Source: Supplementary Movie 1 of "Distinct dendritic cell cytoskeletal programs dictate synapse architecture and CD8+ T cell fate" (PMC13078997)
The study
The authors grow dendritic cells from the bone marrow of wild-type C57BL/6J mice, mature them with LPS, and study the dendritic cell side of the immunological synapse, the contact with a T cell. In a simplified pseudo-synapse, glass coated with an antibody against MHCI stands in for the T cell.

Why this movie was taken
Fixed cells show only one time point, so live cells were filmed on the coated glass. Cells are loaded with CellTracker Deep Red, a whole-cell dye (shown in grey); it does not mark actin or any specific structure. TIRF microscopy shows only the part of the cell very close to the glass. Single panel; no drug treatment is stated. Acquisition began immediately after cells were added, one image per minute for 3 h at 37 °C and 5% CO2. The printed clock is hh:mm (00:00 to 03:00). The file has about 165 frames, fewer than expected for one per minute, so use the clock. Scale bar 20 µm.

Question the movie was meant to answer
What shape does each cell's contact with the glass take, and how, if at all, does it change over time?

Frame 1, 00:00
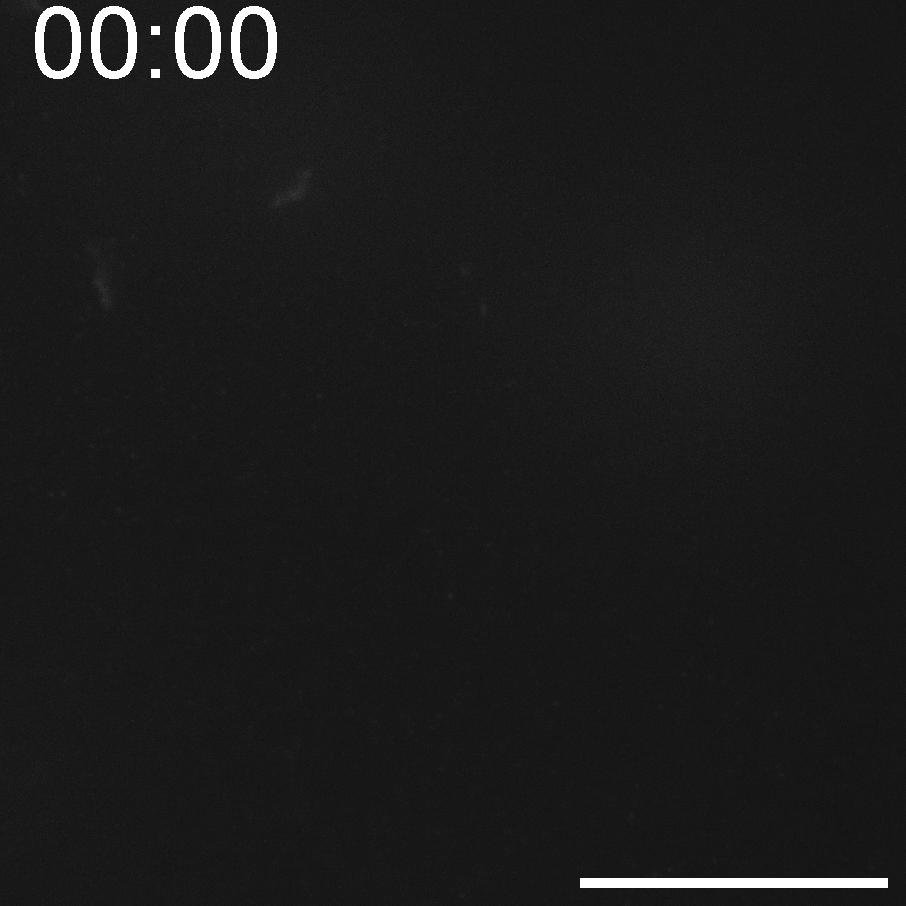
Mature dendritic cells present peptide on MHCI to CD8+ T cells and hold them through an immunological synapse. The T cell side of this contact is well studied: in T cells, receptor engagement drives actin-based spreading and, in many settings, a ring-shaped contact. The dendritic cell side is less well known. Here LPS-matured dendritic cells settle on glass whose anti-MHCI antibody binds the MHCI on their surface, imitating only that part of a T cell's grip, without a T cell's own forces, co-stimulatory ligands or adhesion molecules. CellTracker fills the cell, so in TIRF its signal reports where cell body or protrusion lies within roughly a hundred or two nanometres of the glass; a dark area could mean lifted membrane or a region poor in dye-filled cytoplasm, and actin must be inferred.

At time zero the cells have barely engaged. Only two small contacts, each a few micrometres long and irregular, are clear, probably the first ruffles or protrusions to touch down. Broad diffuse glows probably come from cells still hovering above the surface, and scattered specks may be debris or membrane fragments. No cell has yet spread a footprint, so any contact shape that appears later will have formed during filming.

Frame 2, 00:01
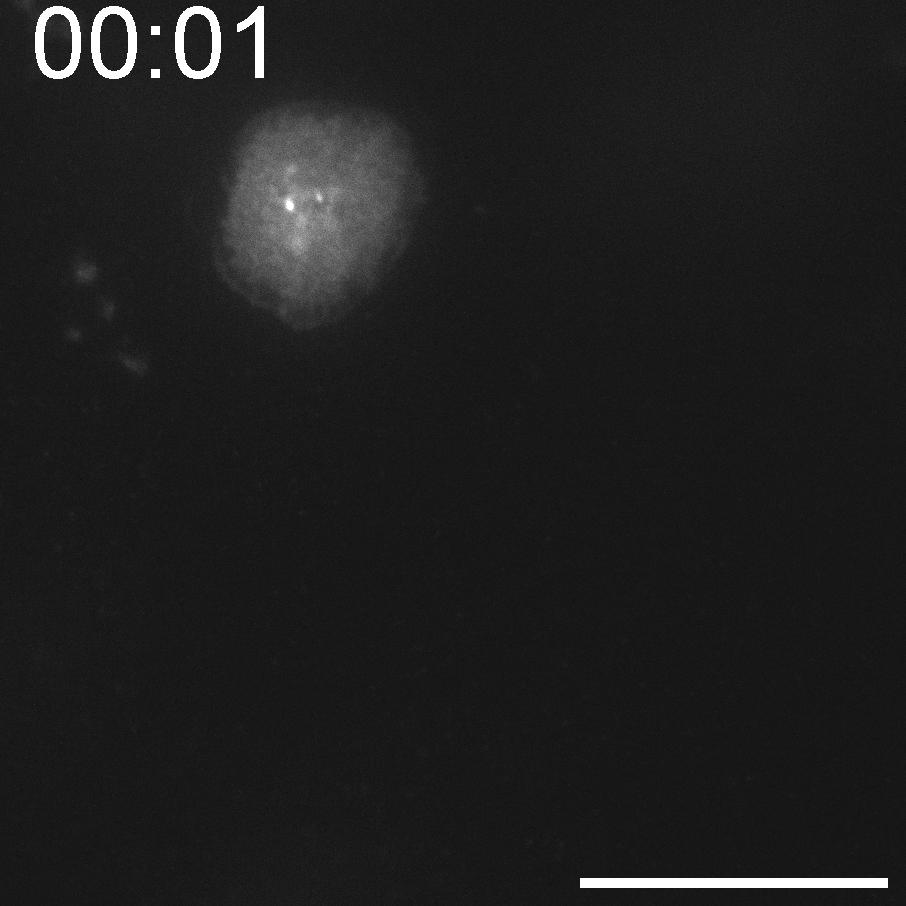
One dendritic cell has gone from a first touch to a broad, filled contact within about a minute, while its neighbour is still probing. The new footprint is about 14 µm across and surrounds the site of one of the small contacts seen at time zero, so that touch probably anchored the cell. Antibody capture of abundant surface MHCI could pull membrane down progressively, like a zipper. An edge advance of roughly 5 µm in a minute would also fit actin-driven spreading, and one interval cannot separate the two.

The contact is a nearly round disc with signal throughout and no dark centre, so a ring is not this cell's starting shape. Its fainter, slightly uneven margin probably marks thin lamella or membrane not yet flat on the glass. The few bright central spots may be dye-rich organelles or especially close cytoplasm.

At the other early contact, several separate small touches appear but have not merged, so cells engage out of step.

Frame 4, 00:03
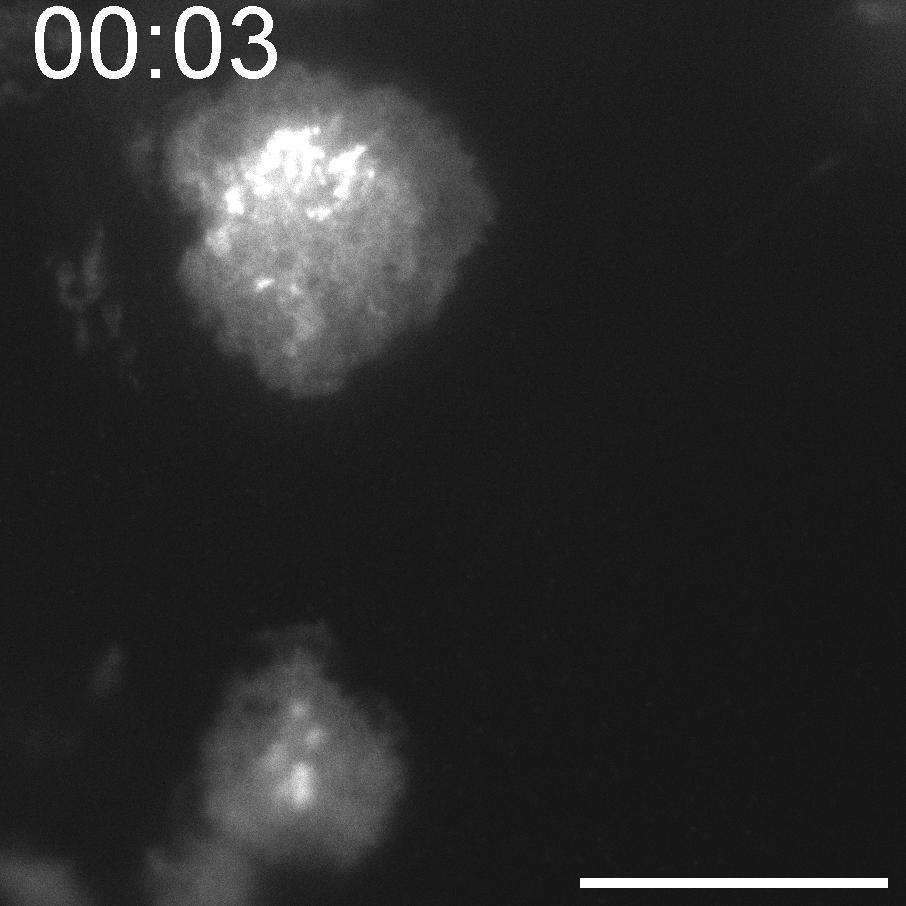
The first dendritic cell spreads quickly and then nearly stops. Its contact widens from about 14 to 20 µm by 00:02 but gains only about 1 µm more by 00:03. Slack membrane taken up during spreading, with rising tension, could slow the edge whether actin or MHCI capture drives it. The now lobed, locally indented margin suggests uneven protrusion or adhesion, but does not settle which.

The few bright spots have become an off-centre cluster of short rods and clumps, which favours dye-rich organelles, perhaps mitochondria or endolysosomes, coming close to the glass as the cell flattens. Directed transport toward the contact is possible but unproven.

A second cell repeats the sequence, going from an irregular touch at 00:02 to a filled footprint about 13 µm across one minute later. The probing neighbour still makes only thin, separate touches. Both spread cells keep dye signal across the middle, so neither has formed a ring.

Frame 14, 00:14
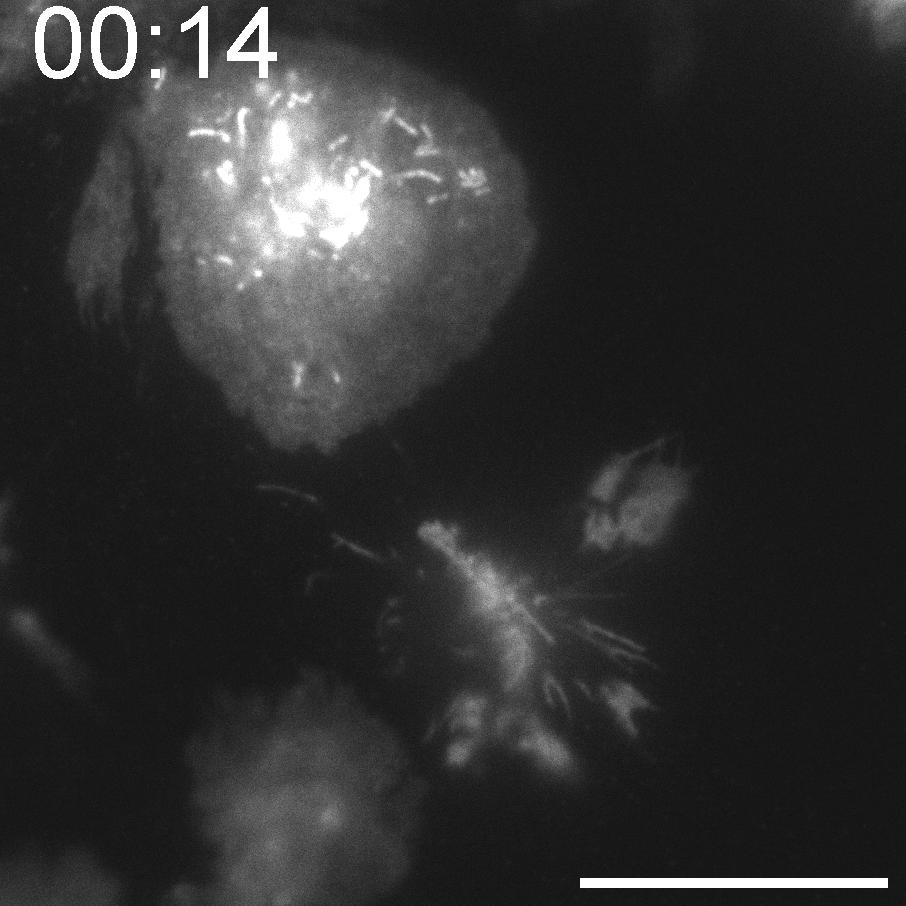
The first dendritic cell is now consolidating its contact rather than racing outward. It gains only about 3–5 µm in width over 11 minutes, reaching about 25 µm, while its side notch fills in and the margin becomes smoother. This supports the idea of a fast capture phase followed by slow, resisted spreading. The footprint stays filled, with no ring.

Inside it, the organelle cluster loosens, and rods up to a few micrometres long, briefly branched, appear outside it and change position between minutes. These shapes favour mitochondria, probably moved along microtubules into the flattened cytoplasm.

The second cell widens slightly to about 15 µm and loses most of its bright spots, so organelles may have moved away from the glass.

A newcomer lands differently: after sparse touches at 00:12, it makes a ridge, patches and thin radiating processes by 00:14, probably folds and filopodia-like dendrites touching first. A disc is therefore not the only starting shape.

The "probing neighbour" has become a narrow strip alongside the first cell, and could instead be that cell's own veil.

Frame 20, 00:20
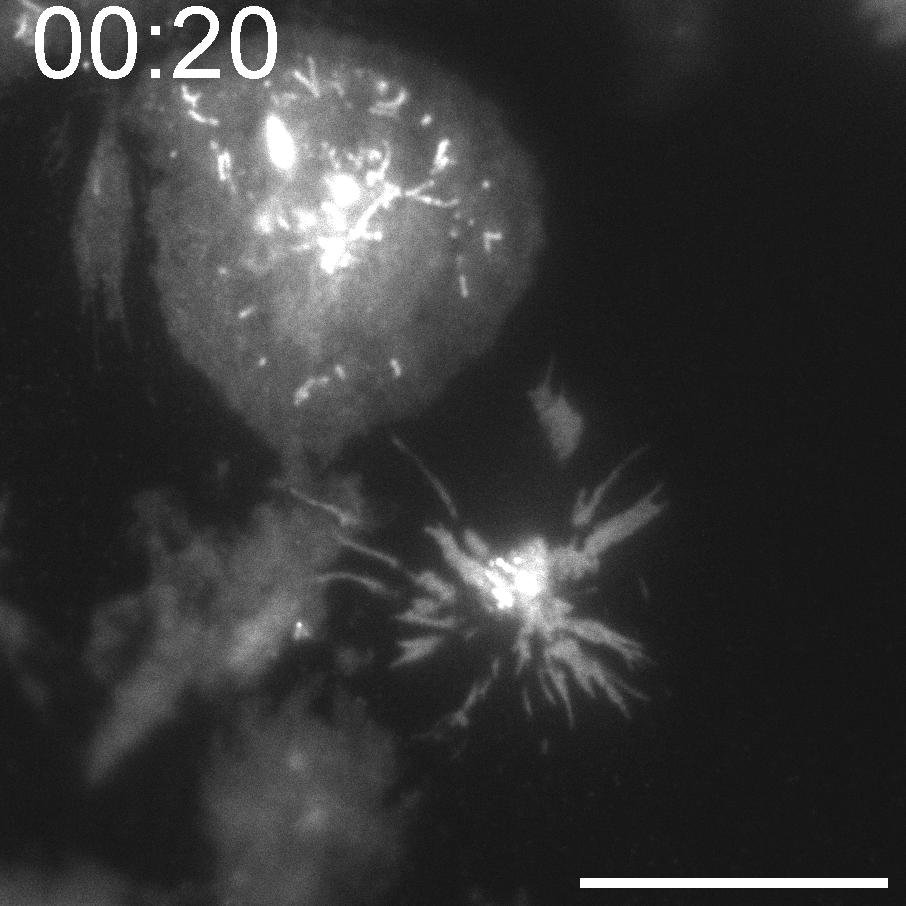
The newcomer organises its scattered footholds into a star: a central hub with radiating arms, some over 5 µm long. Dark gaps persist between the arms, so it has not zippered into a disc over these six minutes. Actin-bundled dendrites or membrane folds probably bear this contact, although the dye cannot show actin. The detached patch beside it at 00:14 gives way to an arm by 00:16, so it was probably the cell's own process. Bright bodies gather at the hub, from one spot at 00:16 to a dense cluster by 00:20, suggesting that organelles and cell body are settling toward the glass.

The first cell stays filled and about 25 µm wide while its probable mitochondria keep rearranging, so its edge has nearly stopped but its interior remains dynamic.

Between these cells, a faint, ragged contact expands mainly from 00:18, probably another cell or veil landing as irregular sheets. Contact shape thus differs among cells, and none has yet formed a clear ring.

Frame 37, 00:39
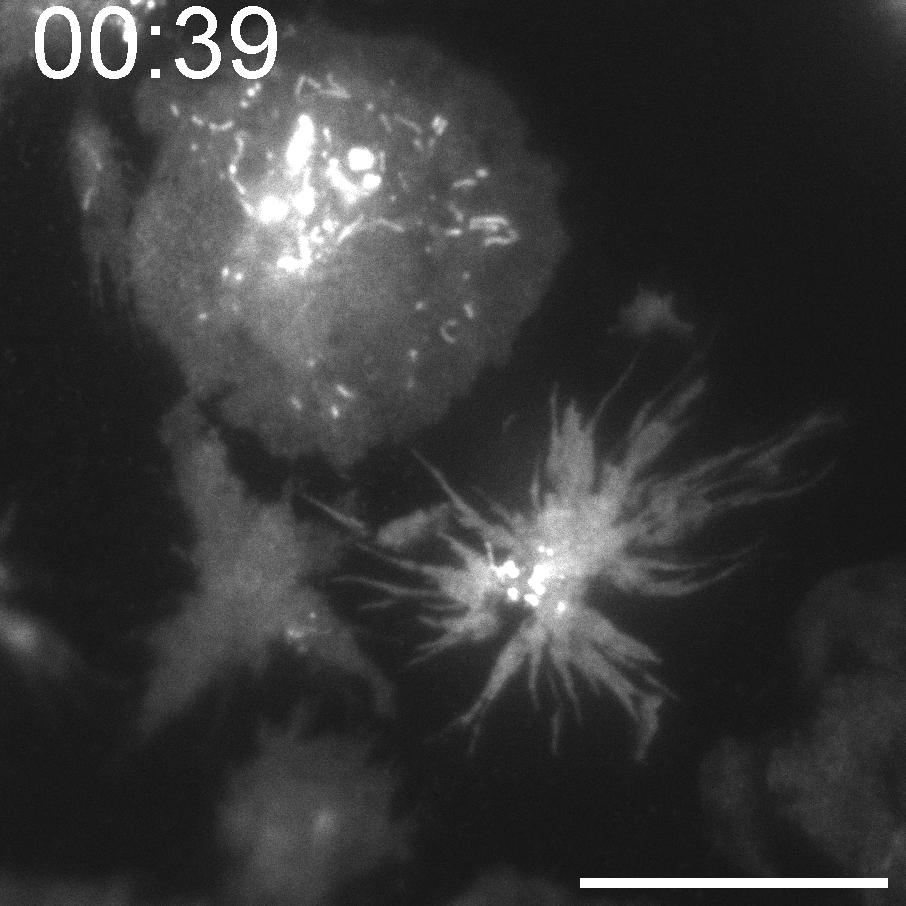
The star-shaped dendritic cell extends its contact by making distant footholds and then closing the gap back to its hub. A separate patch beside it at 00:20 lengthens and joins the hub by 00:27, so protrusions probably arch above the glass, touch near their tips, and are captured inward. Other far touches appear on the same side, and one is still isolated at 00:39. Its span, thin arm tips included, grows by about 40%, from roughly 25 to 35 µm, mostly in that direction. Between arm bases, membrane now forms a continuous sheet, while outer arms stay separate: partial zippering, perhaps with actin-driven protrusion. The hub's bright cluster resolves by about 00:35 into a loose group of round bodies, more like vesicles than mitochondria.

The first cell creeps to about 28 µm with a finely scalloped margin, so its edge is slow but not arrested. The ragged sheets between them consolidate into a filled, multi-armed contact, favouring a separate cell. A further cell lands as faint broad patches. Still no ring.

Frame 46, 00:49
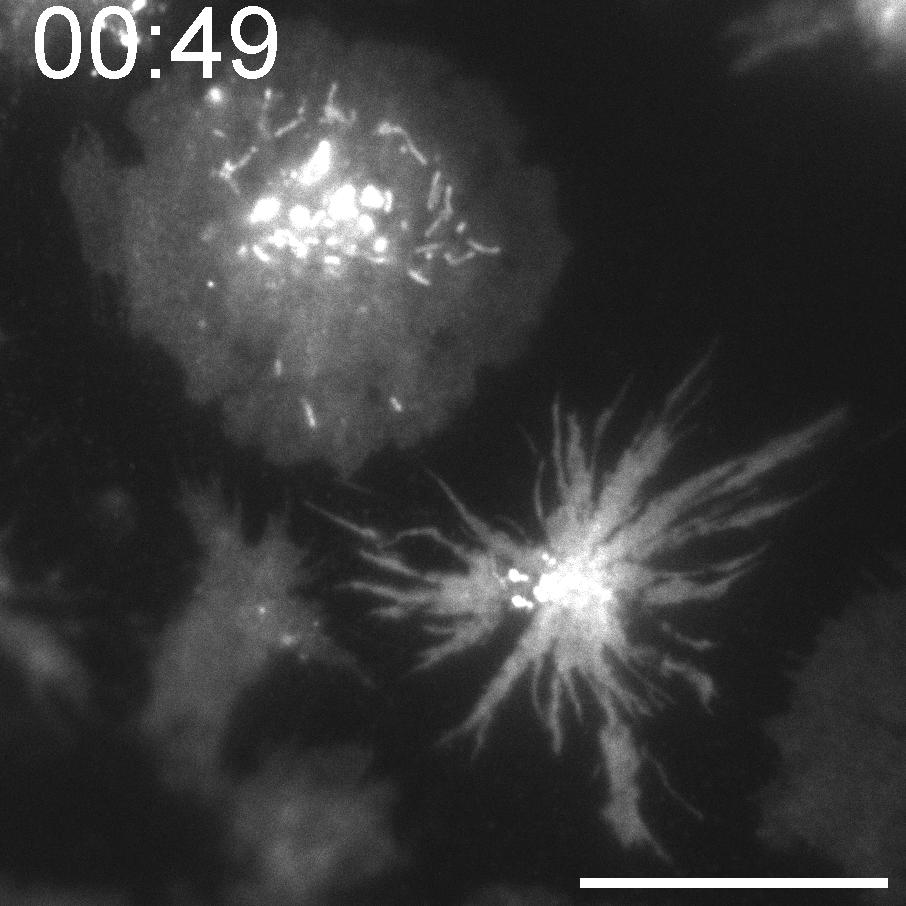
The star-shaped dendritic cell is now strengthening its centre while still sampling the glass at its periphery. Its hub grows from a few bright bodies into a broad bright zone from 00:42 onward, probably as cell body and organelles settle closer to the glass. A broad new arm reaches roughly 6 µm beyond the earlier margin by 00:42 and persists. The isolated foothold disappears without visibly joining the hub, so the earlier capture-and-fill sequence is not the fate of every touch; weak ones probably release.

Contacts are reversible elsewhere too: the multi-armed neighbour withdraws one arm by about 5 µm and thins another, while extending on its opposite side. By contrast, the late-landing cell's patches merge into a filled sheet by about 00:41.

The first cell's outer edge barely moves. The strip beside it becomes continuous with its footprint, favouring its own veil. Round bodies collect centrally, with probable mitochondria arcing around part of the cluster. No contact is ring-shaped yet.

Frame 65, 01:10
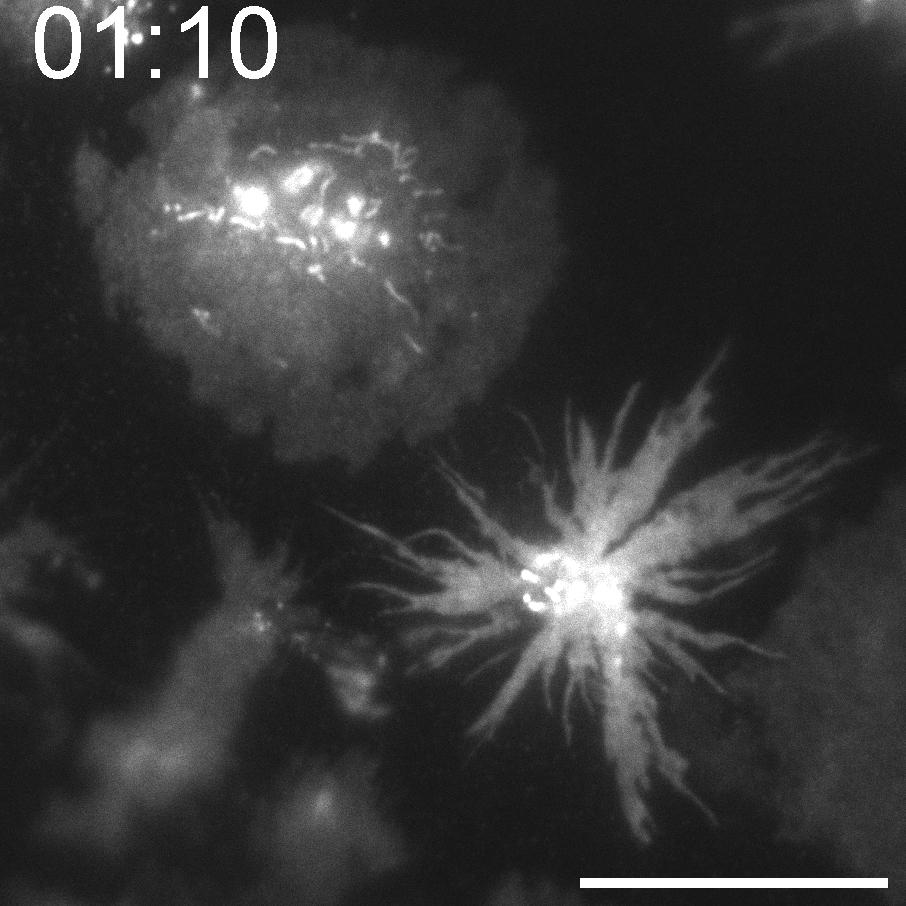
The star-shaped dendritic cell is now filling in its contact rather than extending it. Its overall reach stays near 35 µm, but parallel strands of its longest arm fuse into a broad sheet with frayed tips. Two other arms thicken, and the isolated touches beside the hub give way to continuous arms. This supports zippering between existing footholds, although cytoplasm flowing into the arms could also widen them; gaps between arms persist.

Its hub brightens in pulses, around 00:55, 00:59 and most strongly at 01:06, so the cell centre repeatedly settles and partly lifts. The round bodies beside it stay distinct throughout. Bright bodies enter the arms only briefly: one in the long arm at 00:59, another at 01:03 and a pair farther out at 01:06, and a rod on the opposite side at 01:01–01:02.

The first cell holds its disc, but the signal in its outer zone falls by about a quarter while the star's arms keep theirs. Bleaching alone is therefore doubtful; its basal cytoplasm may be thinning or lifting. The second cell's disc has shrunk to about 10 µm.

A neighbouring filled cell advances about 6 µm, mainly after 00:59, and meets the star's arms without provoking obvious withdrawal. The multi-armed cell narrows at one end and extends at the other, becoming elongated. Still no ring.

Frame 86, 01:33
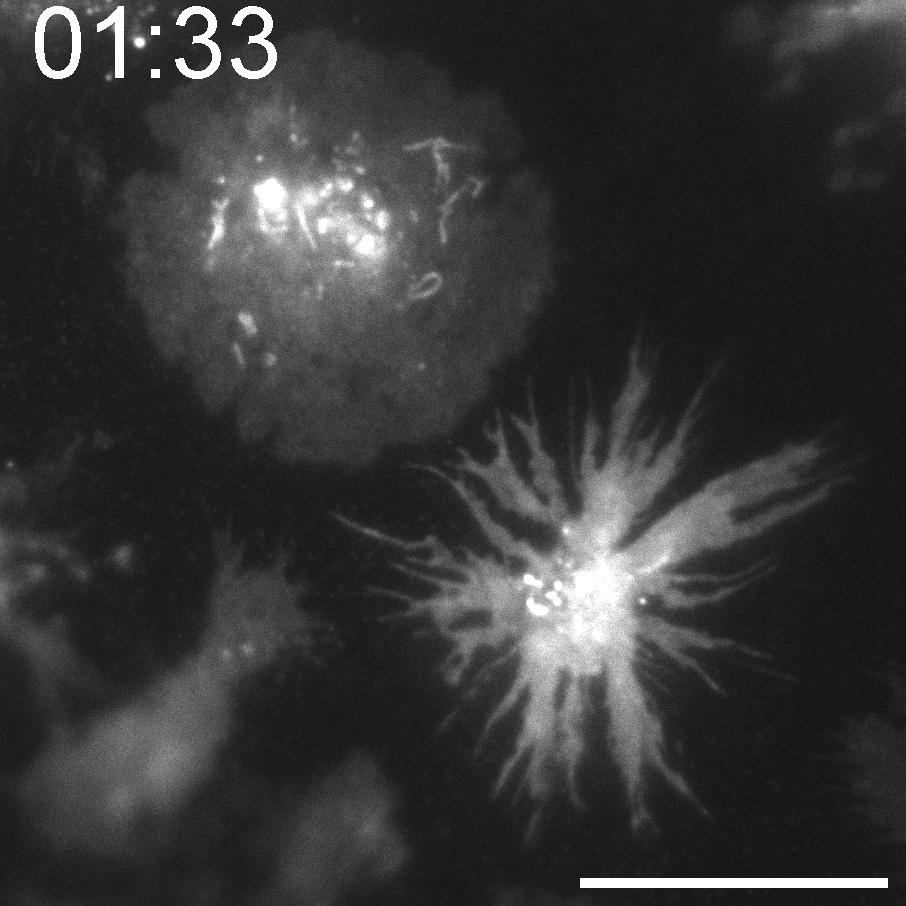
The star-shaped dendritic cell builds a new arm from a distant foothold, then drives cytoplasm toward it. An isolated touch on its lower side at 01:23 is continuous with the hub by 01:25, and by 01:26 this arm reaches about 20 µm from the hub. The cell's brightest mass, which lay in the base of the longest lower arm at 01:14–01:18 and then dispersed, surges along the new arm from 01:26. It stretches some 12 µm by 01:29 and withdraws over the next few minutes. The far tip has gone by 01:28, yet a broader sheet with several arms remains at 01:33. Capture came first here and cytoplasm followed, so filling probably consolidates contacts as well as widening them. The small round bodies beside this mass barely move, so not all cargo flows with it. Gaps between arms persist.

The filled neighbour first spreads farther along these arms, until about 01:18, then is roughly halfway back by 01:26 and nearly gone by 01:33. Its contact was reversible; whether the encounter triggered this is unclear. Several small irregular touches beside the star also appear and release within minutes, the largest at 01:21.

The first cell loses most of its side veil and about 2 µm of margin, while its probable mitochondria form branched and looped shapes. Its disc stays filled, so there is still no ring.

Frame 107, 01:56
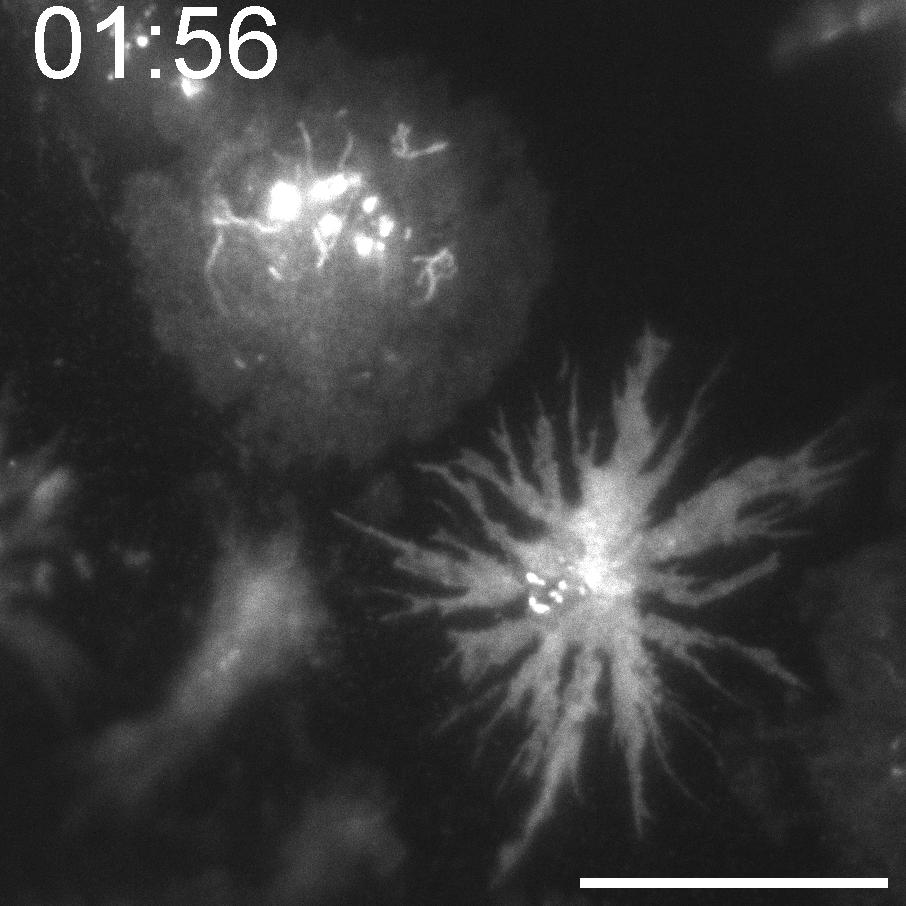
The star-shaped dendritic cell keeps rebuilding its arms without becoming a disc or ring. Two thin neighbouring arms merge into one broader arm by 01:41 that persists, again fitting zippering, whereas the long arm, still a broad sheet at 01:46, splits into frayed strands by 01:52. Contact filling is therefore reversible. One arm broadens and reaches roughly 4 µm farther by 01:56 while its neighbour narrows, suggesting that membrane or cytoplasm is redistributed between arms.

The hub's bright mass shrinks by 01:56, but the round bodies stay put, as if held beside the hub. Short rods appear in different arms around 01:40 and 01:46–01:48, supporting transient organelle entry; widespread blur at 01:36, 01:48 and 01:55 is focus loss, not detachment.

The first cell keeps its filled disc while its probable mitochondria form a large loop by 01:48–01:52, then branched strands beside the central bodies. The elongated cell narrows its contact, then its end nearest the first cell brightens at 01:55–01:56, probably as its body settles there. A faint sheet, perhaps the retreated neighbour returning, spreads toward the star from about 01:42, reaches its arms by 01:50, slips back at 01:53–01:54 and advances again by 01:56.

